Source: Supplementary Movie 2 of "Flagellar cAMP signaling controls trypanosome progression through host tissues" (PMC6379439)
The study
The authors delete PDEB1, a flagellar phosphodiesterase (an enzyme that removes cAMP), in the parasite Trypanosoma brucei. They test how these cells grow and move in culture and how they fare in tsetse flies.

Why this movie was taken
It is part of the basic description of how single cells swim. It shows PDEB1 knockout procyclic (insect-stage) cells in a thin liquid chamber between two coverslips; companion movies show wild type and a trypanin knockout, a known motility mutant. Phase contrast, x10 objective with x2 magnification, no fluorescent marker: grey levels are optical contrast only. Five clips are joined one after another, with a file name such as "pdeb1_1.avi" printed in the frame, so abrupt changes of scene may be cuts. Recorded at 496 frames per second (about 2 ms per frame), played at 30 per second; many frames in the file are repeats. No clock or scale bar is seen in the two frames checked.

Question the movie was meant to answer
How do the flagellum and cell body move in swimming cells that lack PDEB1?

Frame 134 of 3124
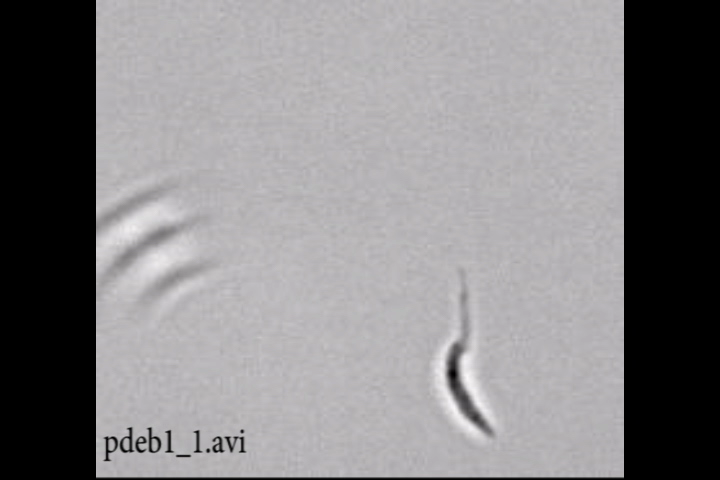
This procyclic trypanosome is a single cell driven by one flagellum, which leaves its pocket near the posterior end, runs attached along the body and extends beyond the anterior tip. From other work, dynein motors slide the microtubule doublets of the axoneme, and the paraflagellar rod runs alongside. Bending waves usually start at the flagellar tip and travel toward the base, so the cell swims tip first. Because the flagellum is attached, each wave also bends and twists the body; base-to-tip waves can back the cell up or reorient it.

Adenylate cyclases in the flagellum make cAMP, and PDEB1, held along the paraflagellar rod, normally breaks it down. Without PDEB1, flagellar cAMP should be high, and the clip tests whether the wave machinery still forms, propagates and steers.

Here the knockout cell is intact and slender, its thick body bowed into an arc that narrows to the presumed posterior end. The opposite end narrows abruptly into a thin, gently curved process, probably the free flagellum with perhaps some of the slim anterior body. The bend fits a flagellum deforming its attached body, but one frame cannot show beating, wave direction or swimming. The fringes nearby are probably a second cell out of focus.

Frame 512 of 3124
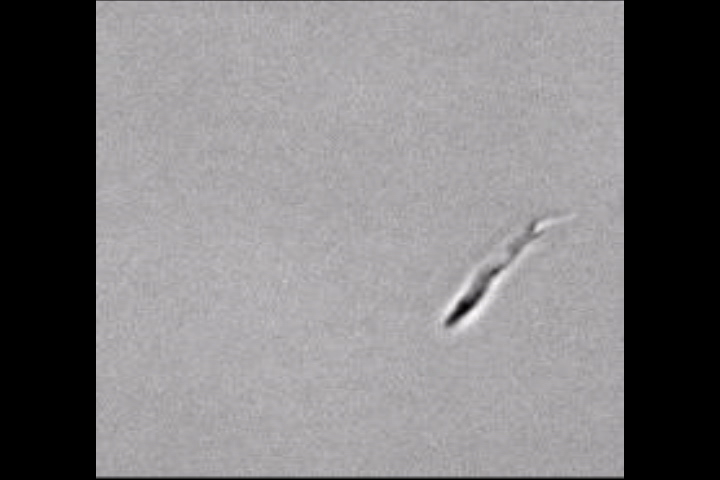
The PDEB1 knockout cell swims tip first and then turns, so its flagellum still generates propulsive force despite presumably high cAMP. The thick posterior end trails, advancing by somewhat less than a cell length toward where the flagellum pointed, in under a second of real time. This supports the earlier assignment of the cell's ends.

During the straight approach, bends visibly run from tip to base: one forms in the free flagellum, enters the slim anterior and passes down the body toward the posterior within about 0.07 s. That is the wave direction that pulls a trypanosome forward in other work (PMC9536576).

Midway the slim anterior folds back through some 150 degrees or more and holds this hook for about 0.13 s, while the posterior stays fairly straight and swings round. The hook then opens and the cell straightens along a heading swung toward the hooked side. A held one-sided bend, rather than one passing wave, therefore accompanies the turn. A switch to base-to-tip beating could produce it, but no wave running that way is resolved.

The flagellum and anterior now differ in contrast from the posterior, probably because the cell has tilted or rolled through focus. One cell cannot show whether its speed or turning is normal.

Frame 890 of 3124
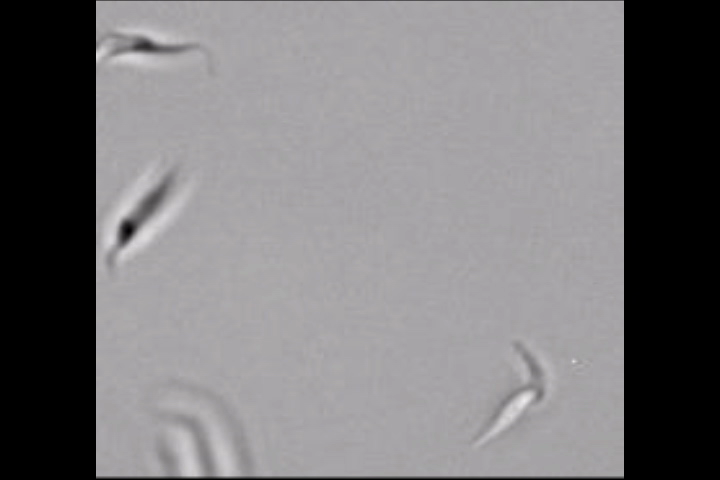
The first PDEB1 knockout cell reorients more than it advances: its flagellum hooks deeply over the body, then unrolls into an S-shape. Meanwhile the posterior swings from side to side and ends up rotated, with little net progress in under half a second. Opposed bends along one flagellum mean dynein sliding is still being switched locally along the axoneme.

A cut then brings in a second clip with new cells, so they cannot be followed from the first. One cell enters the field flagellum first by about half a body length, so tip-led swimming is not unique to the first cell. The isolated cell mostly stays in place. Its anterior curves one way, extends with small waves, then bends at nearly a right angle the other way, as in the earlier hooking turn. Another cell looks foreshortened and then elongated with little displacement, probably tilting or rolling in depth.

PDEB1 loss thus leaves strong bending intact, but with no wild type here, normal steering cannot be judged.

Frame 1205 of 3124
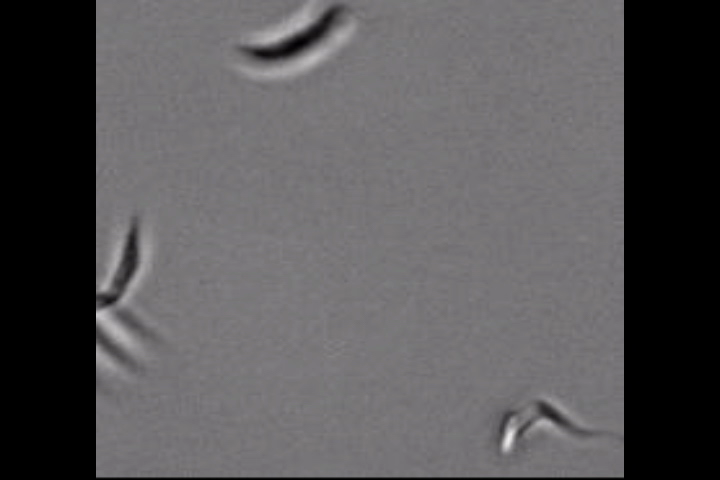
Two PDEB1 knockout cells now make tip-led progress while a third mainly turns, so flagella lacking the enzyme still support both behaviours. The cell that had just entered advances by roughly a body length in at most about 0.6 s of real time, and its heading swings. Its body arches, bows the opposite way, straightens and then becomes S-shaped, as expected if the attached flagellum's waves bend it; rolling probably contributes. At this scale viscosity stops any coasting, so that progress needs sustained, non-reciprocal beating. The cell earlier described as barely displaced also creeps flagellum first, by about half a body length, while its flagellum swings.

The isolated cell keeps its posterior nearly in place and sweeps its anterior through a hook to the opposite side, then extends it. An anchored posterior or simply a turning beat could explain this. Wave direction is not resolved in these cells. The defocused cell also flexes and shifts, but its final overlap with a neighbour may only be projection.

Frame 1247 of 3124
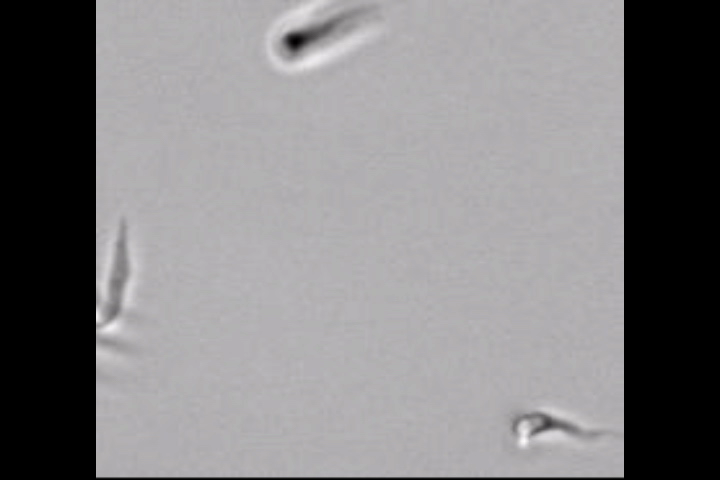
The PDEB1 knockout flagella keep passing bends into their attached bodies, and a second cell now hints that its waves run from tip to base. The cell far from the overlapping pair begins bowed one way. A sharp opposite bend appears near its thin, presumed flagellar end, then a broad reversed arch spans the body, and finally the curve tightens near the thick posterior. This sequence, at most about 0.09 s, fits a tip-to-base wave, the normal forward-swimming direction, although rolling or successive separate bends could mimic it. The posterior then collapses into a compact dark spot, probably because it tilts toward the optical axis.

In the overlapping pair, the focused cell's bend opens, a kink briefly crosses its body, and it straightens while the pointed end stays nearly in place. Its defocused neighbour swings one way and then back beyond its starting angle. The deeply folded cell tightens its hook while its free flagellum flexes, and its posterior shifts only slightly in that direction.

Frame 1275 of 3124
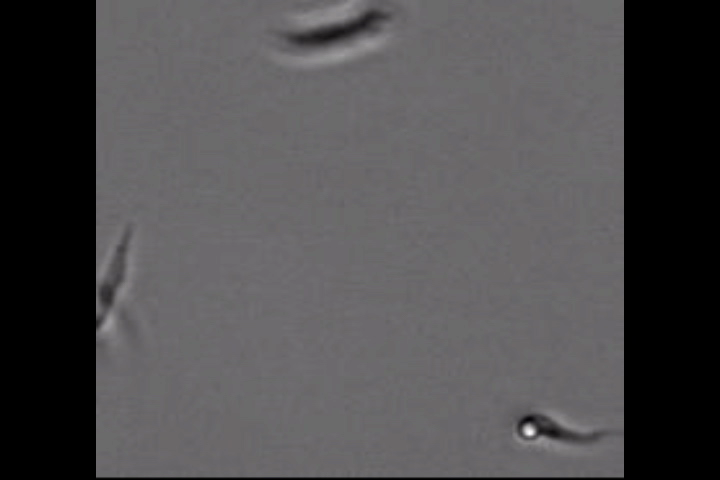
The PDEB1 knockout cells keep bending and turning in three dimensions, with little net travel in at most about 0.06 s. The cell far from the pair rotates its posterior back toward the focal plane: its compact dark end opens into a full-length arch, which then flattens as the slim end bends the opposite way. So rapid a recovery supports tilting, rather than rounding up, as the cause of the earlier collapse. The new bend at the presumed flagellar end, while the body still curves the old way, again hints at tip-to-base waves.

The folded cell's free flagellum straightens, then takes on a reverse curve running into the anterior body, while the hooked posterior closes into a ring. The body is probably curling or turning end-on there, although overall darkening also changes its contrast. In the pair, the focused cell's hook opens and its body tilts, and its defocused neighbour swings to a steeper angle.

Axonemal bending thus continues vigorously, but these postures yield reorientation more than progress.

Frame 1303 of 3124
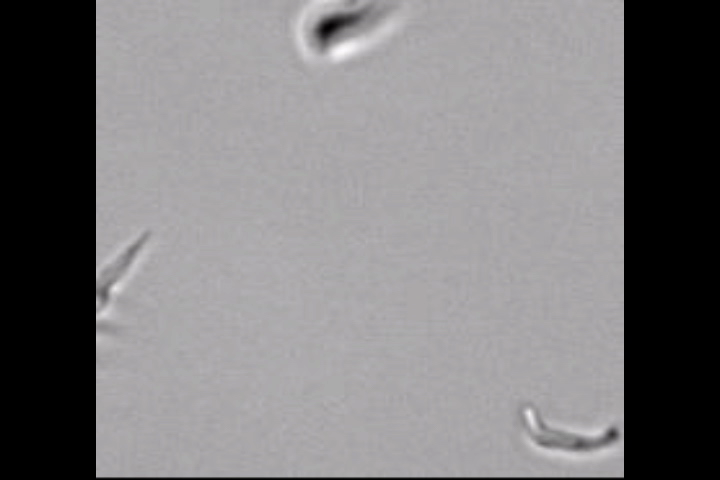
The folded knockout cell swings its posterior back toward the focal plane while its flagellum keeps beating. The bright-centred ring at its posterior opens steadily into a short bright rod angled off the body, within at most about 0.06 s. The ring was therefore probably the posterior seen end-on, rather than a body curled into a closed loop. Meanwhile the free flagellum hooks, straightens to full reach, then curves back toward the hooked side. Its end finally shortens into a dark spot, probably tilting out of plane. As the flagellum is attached, such bends would tip and roll the body, consistent with the two ends changing depth.

The cell far from the pair pivots, arches and foreshortens into a compact dark body with a faint thin process. It went through the same arch and foreshortening about 0.11 s earlier, and the dark body is again at its trailing end, so that end is the posterior and the faint process the flagellar side. The earlier tip-to-base hint therefore stands, although a body that rolls once per such cycle could give the same repeat. In the pair, the focused cell's pointed end leans steadily over while its neighbour swings toward it.

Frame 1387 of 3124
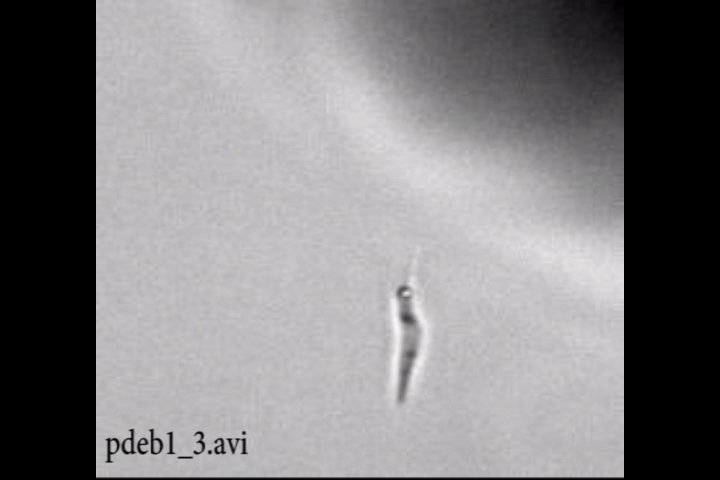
In a new clip, a single PDEB1 knockout cell beats vigorously but barely travels, and its bends again seem to pass from tip to base. Here the ends are clear: a thin free flagellum extends from the slim anterior, opposite the thick posterior.

Over at most about 0.11 s, the flagellum first folds sharply where it leaves the body. A similarly directed bend then lies farther back in the anterior, while an opposite curve forms toward the tip. The body next bows in that second direction, as if alternating bends were passing from flagellum to body. The anterior turns out of focus midway, so the direction remains probable.

Finally the free flagellum looks short and faint, and a bright-centred dot sits at its junction with the body, probably a segment turning end-on in a three-dimensional beat. The posterior shifts mostly sideways, so this bending mainly realigns the cell.

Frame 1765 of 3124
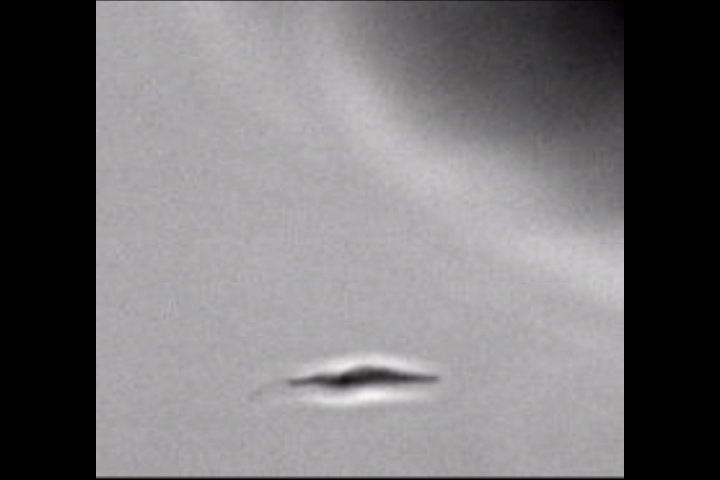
The knockout cell turns by about a right angle: its anterior, led by the flagellum, swings into a new heading and the body follows. The free flagellum first juts sideways, then the slim anterior darkens into a spot, probably tilting end-on. It reappears as a hook that stays near the same place in the anterior, present at every moment for about 0.3 s, before it shifts back, opens into a broad arch and straightens. The posterior meanwhile swings the opposite way, as expected when a free cell turns in viscous fluid without outside torque.

Beyond the hook, the outer anterior and flagellum curl and extend again and again, about once every 0.05 s. The flagellum is thus still beating at around 20 times a second while the hook is held through about six beats. The hook is therefore a sustained bend and not one tip-to-base wave; probably it adds a steady asymmetry to an ongoing beat, which draws the anterior round. The body heading drifts slowly while the hook is held and completes its swing quickly as the hook opens.

The cell's centre advances only about a third of a body length, supporting the earlier reading of realignment over progress. The final longer outline suggests the cell now lies flatter in the focal plane.

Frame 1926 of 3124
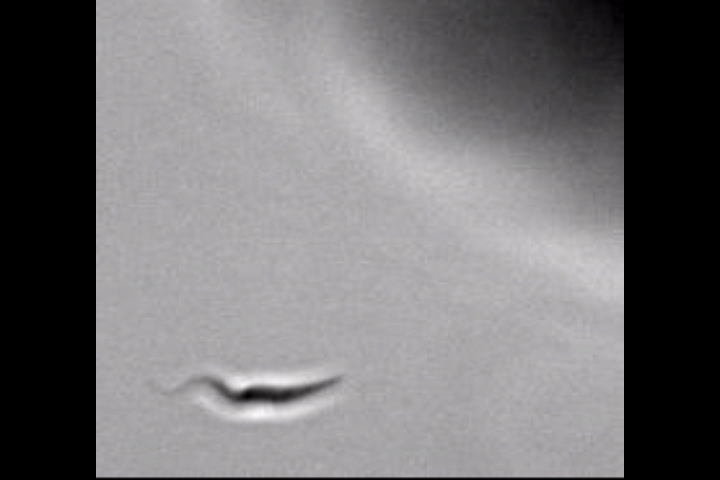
The knockout cell has switched from turning to a nearly straight, tip-led run, so a flagellum lacking PDEB1 can sustain directed propulsion. Flagellum and posterior advance together by about two-thirds of a body length in at most about 0.33 s, with the body staying close to the heading set by the turn.

The bends are shallower than the earlier hook and lie mainly in the free flagellum and slim anterior, reversing sides repeatedly. The attached body alternately arches and flattens, and the posterior swings from side to side, as expected from lateral forces that largely cancel while forward thrust accumulates. Some of these shape changes may be rolling.

Samples about 0.05 s apart are close to a typical beat, so bends cannot be followed between them. However, a smooth flagellum is pushed opposite to its waves, so this steady advance implies that tip-to-base beating dominates. What triggers the switch, and whether cAMP influences it, cannot be seen here.

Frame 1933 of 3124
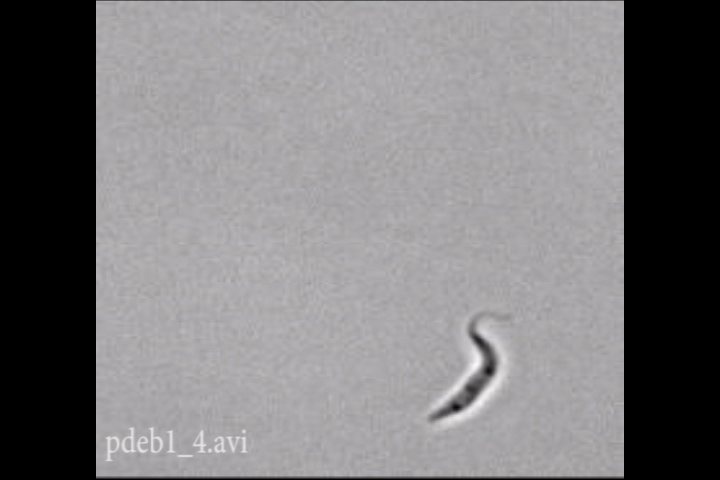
A different PDEB1 knockout cell now appears after a cut to the fourth clip, so its new heading and shape are not a continuation of the previous run. Its attached flagellum and body carry two opposed bends at once: the slim anterior arches one way, and the free flagellum curls back the other way just beyond it. Doublet sliding must therefore differ between neighbouring stretches of the axoneme, as in the earlier cells.

The thick posterior third stays nearly straight, while curvature tightens toward the flagellar tip. From other work, a corset of microtubules under the membrane stiffens the body, and the free flagellum, lacking that load, bends more easily. Dark spots within the posterior half are probably dense organelles or granules, but phase contrast cannot identify them.

This cell lies largely in the focal plane, with both ends clear, so it should be good for tracing wave direction. A single posture shows neither beating nor swimming yet.

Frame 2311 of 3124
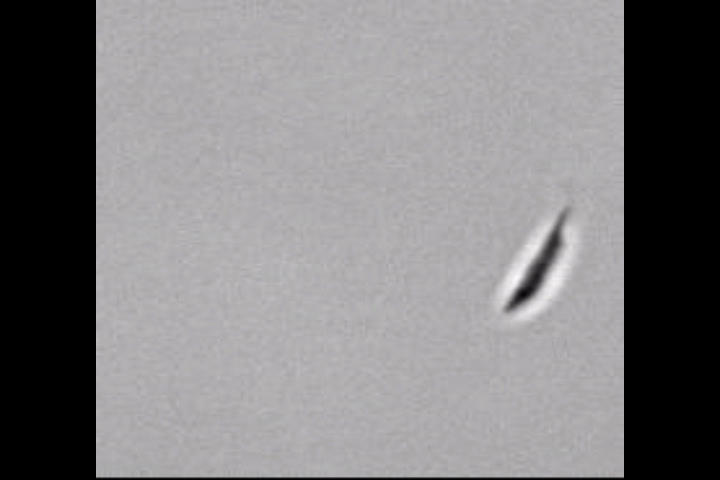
This fourth-clip PDEB1 knockout cell swims flagellum first and advances by about one body length in at most about 0.76 s, but its progress is not even. For most of this time its posterior swings from side to side through some 60 to 70 degrees about every 0.12 s, and the cell moves at roughly 1.5 lengths per second. The body bows one way, straightens, kinks and reverses, and the free flagellum often curves opposite to the body, so about one S-shaped wave probably spans the cell. The overall heading changes little, as expected if opposing lateral forces largely cancel.

Late in the run, for nearly 0.2 s, the rocking stops and the cell slows to about a third of that speed. The anterior holds a bend, then a sharp elbow moves back along the body while an opposite curve follows from the flagellum, and the body straightens. This is a tip-to-base wave seen directly, in slow form. Beating and progress fall together, as they must when viscosity stops any coasting. A brief pause of the beat is the likely reason, unless the file's timing is uneven here.

The granular interior gives way to a uniformly dark body with a wider halo, and the flagellum fades, so the cell probably also moves or tilts in depth.

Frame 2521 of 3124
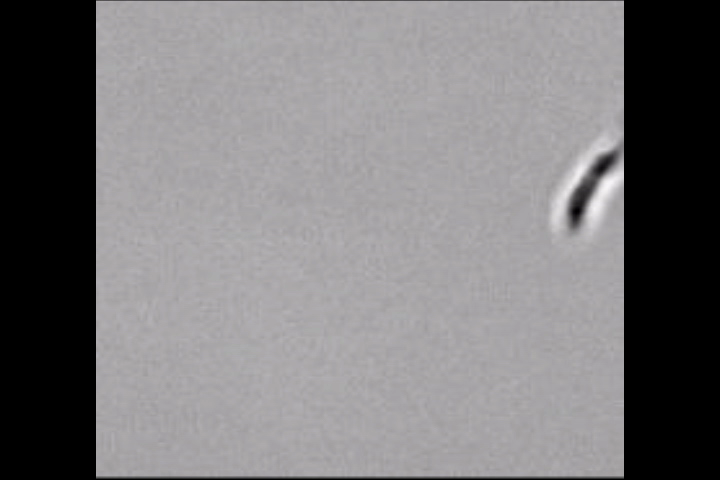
The fourth-clip knockout cell regains its earlier speed and rocking and runs tip first again, so its PDEB1-lacking flagellum sustains forward thrust through large bends. Its body advances by roughly three-quarters of a body length in at most about 0.42 s, along nearly the same heading, until the flagellar end reaches the edge of the field.

The bends mostly alternate between sides: the slim anterior kinks one way, the whole body bows deeply the other way, reverses into an opposite arch, hooks back near the flagellar end, then reverses and flattens. Each reversal takes at most about 0.07 s, as expected from opposing sets of dyneins taking turns, though unseen beats may intervene and wave direction cannot be followed. The posterior swings to and fro about every 0.12 s, yet the heading hardly drifts, so lateral forces still nearly balance.

The faded free flagellum becomes visible again, curving opposite to the deepest bow. Tilting or defocus therefore probably explains its earlier loss of contrast. Rolling may add to the apparent reversals.

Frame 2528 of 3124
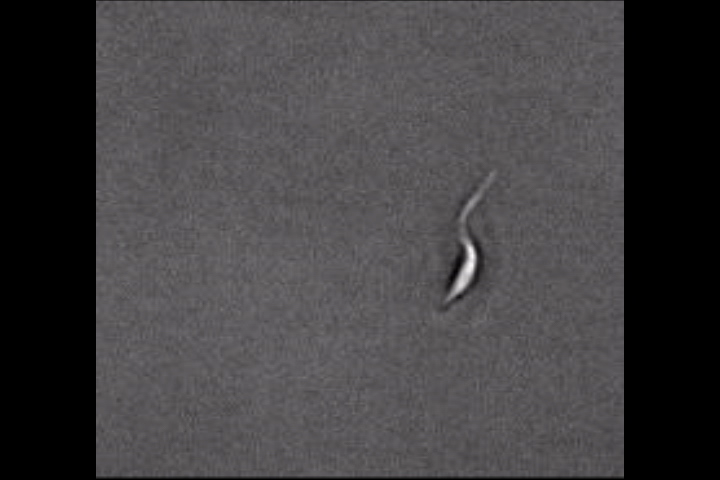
A cut to the last clip brings in another PDEB1 knockout cell, so its position and shape do not continue the previous run. Its flagellum again holds two opposed bends at once. The thick body bows one way, and the thin anterior part bends back the other way just ahead of it, so dynein sliding must differ between neighbouring stretches of the axoneme.

The outer part of the thin process is nearly straight, unlike the curled tip of the fourth-clip cell, so the tighter curvature there was probably a phase of the beat rather than a fixed feature of the less loaded free flagellum. The process makes up about half the cell's length, more than is usual for a procyclic free flagellum, so it probably includes slim anterior body.

The reversed contrast is probably a focus difference, not a change in the cell. The shape then holds unchanged, but repeated frames could explain that, so neither a pause nor swimming can be inferred.

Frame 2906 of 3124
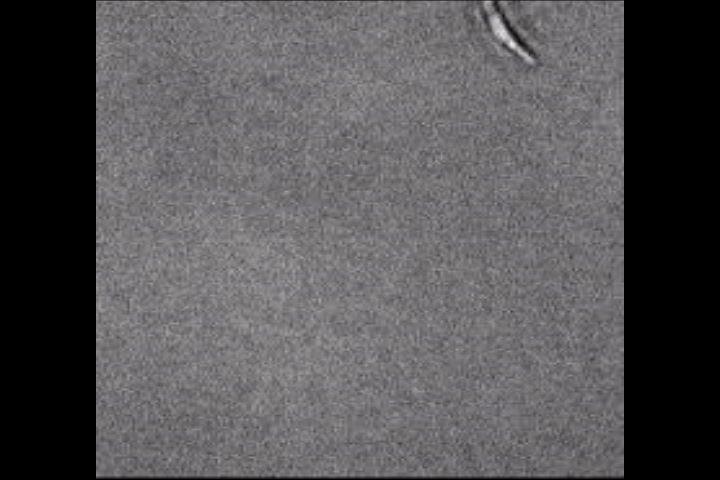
This last PDEB1 knockout cell makes the longest run of the movie, swimming flagellum first until its anterior leaves the field. Its posterior advances by about 1.7 cell lengths in at most about 0.76 s, while its body rocks from side to side about every 0.07 s. Such steady progress again implies net tip-to-base beating, and the leading thin process confirms which end is anterior.

Midway through the run, the cell carries three alternating bends: the thick body bows one way, the slim anterior curves back, and the free flagellum hooks again near its tip. Dynein sliding is thus patterned over more than one S-shape. The same body bow returns once per rocking cycle, when the cell has moved on, so the beat does not pause.

The posterior swings to both sides while the path stays fairly straight, so lateral forces largely cancel. Whether the final body tilt starts a turn cannot be judged, because the flagellum is out of view. Strong propulsion therefore survives without PDEB1.

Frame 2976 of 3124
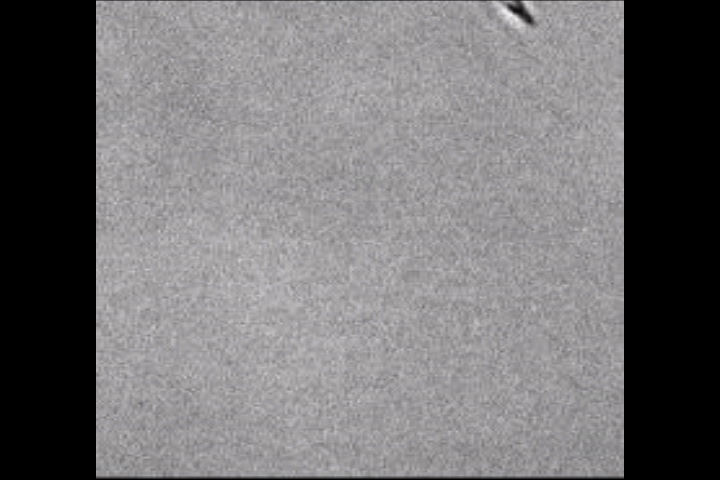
The last PDEB1 knockout cell keeps swimming out of view, and its trailing posterior now reports the rhythm of a body whose flagellum can no longer be seen. The posterior tip swings from one side to the other and back, then repeats this, while drawing steadily toward the heading over at most about 0.14 s. Two full swings give a period of about 0.07 s, the same as during the run before. This lies within the usual procyclic beat range, but a swing need not be one flagellar wave. In the companion wild-type movie the posterior sways about 4 to 6 times a second while bends in the anterior alternate 13 to 16 times a second, so the sway there is probably rolling. Here too it probably mixes recoil and roll.

This settles the question left open by the last note: the body tilt seen there was one phase of this side-to-side swing, with no turn in view. The attached body also reverses its bow early on, as expected if alternating bends reach the posterior. At least in this cell, regular, propulsive movement persists without PDEB1.

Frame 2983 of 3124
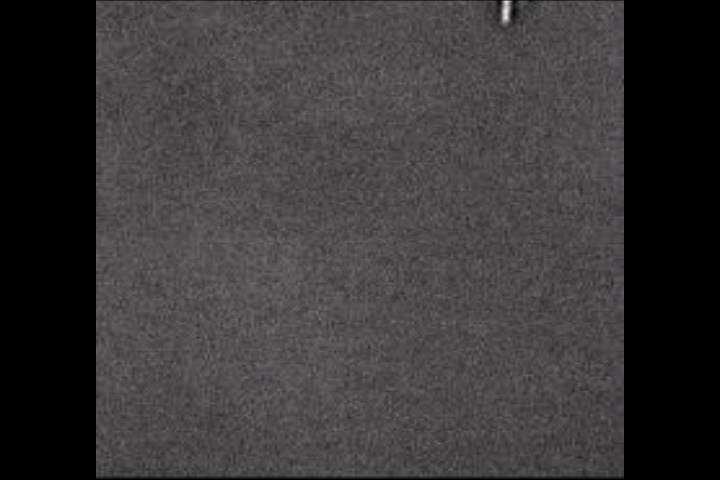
The last knockout cell's trailing posterior swings to the other side again, continuing the rocking that accompanies its beat. Within at most about 0.014 s, the tip shifts sideways by about two body widths and the visible body turns from slanting to nearly straight in line with its exit from the field. The tip gains no measurable distance along that path, but this is only a fraction of the rocking period, so it does not mean propulsion has stopped.

The posterior also changes from dark to bright, probably because it tilts or rolls through the focal plane during a three-dimensional beat. The whole background darkens with it, so image rescaling or an illumination change contributes, and an unmarked cut cannot be fully excluded. If this is the same cell, such quick reversal supports reading the opposite contrast at the start of this clip as an optical effect. The flagellum remains out of view, so wave direction cannot be tested.

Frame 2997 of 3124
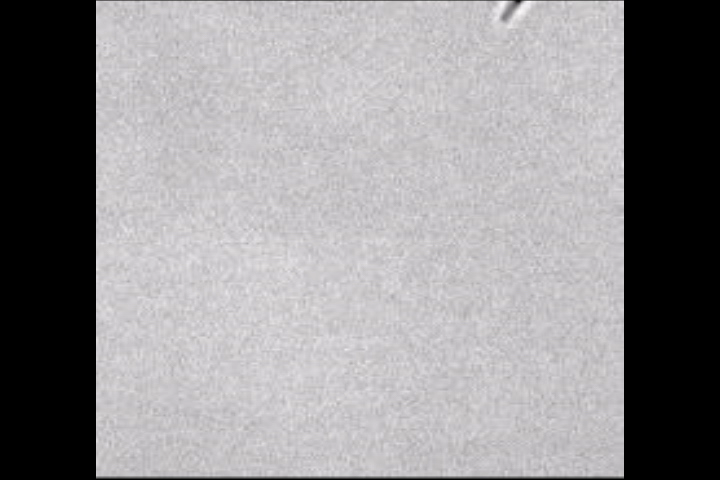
The knockout cell is still beating, and its visible posterior rocks as the unseen flagellum works. In at most about 0.03 s, the body swings from in line with its exit path to a clear slant while the posterior tip hardly moves sideways. The tip first draws in toward the edge of the field, then comes back out by a similar amount, with almost no net advance. Probably the posterior tilts out of plane and returns, or the cell jerks forward and recoils within one beat. This is too short, and too little of the cell shows, to tell those apart or to say that propulsion has slowed.

The posterior also turns from brighter to darker than the surrounding medium. The background brightens with it, which suggests automatic grey-level scaling, but scaling alone cannot reverse contrast against the medium. A real change of tilt or depth is therefore likely, supporting a three-dimensional beat and making the unmarked cut considered last time less likely.

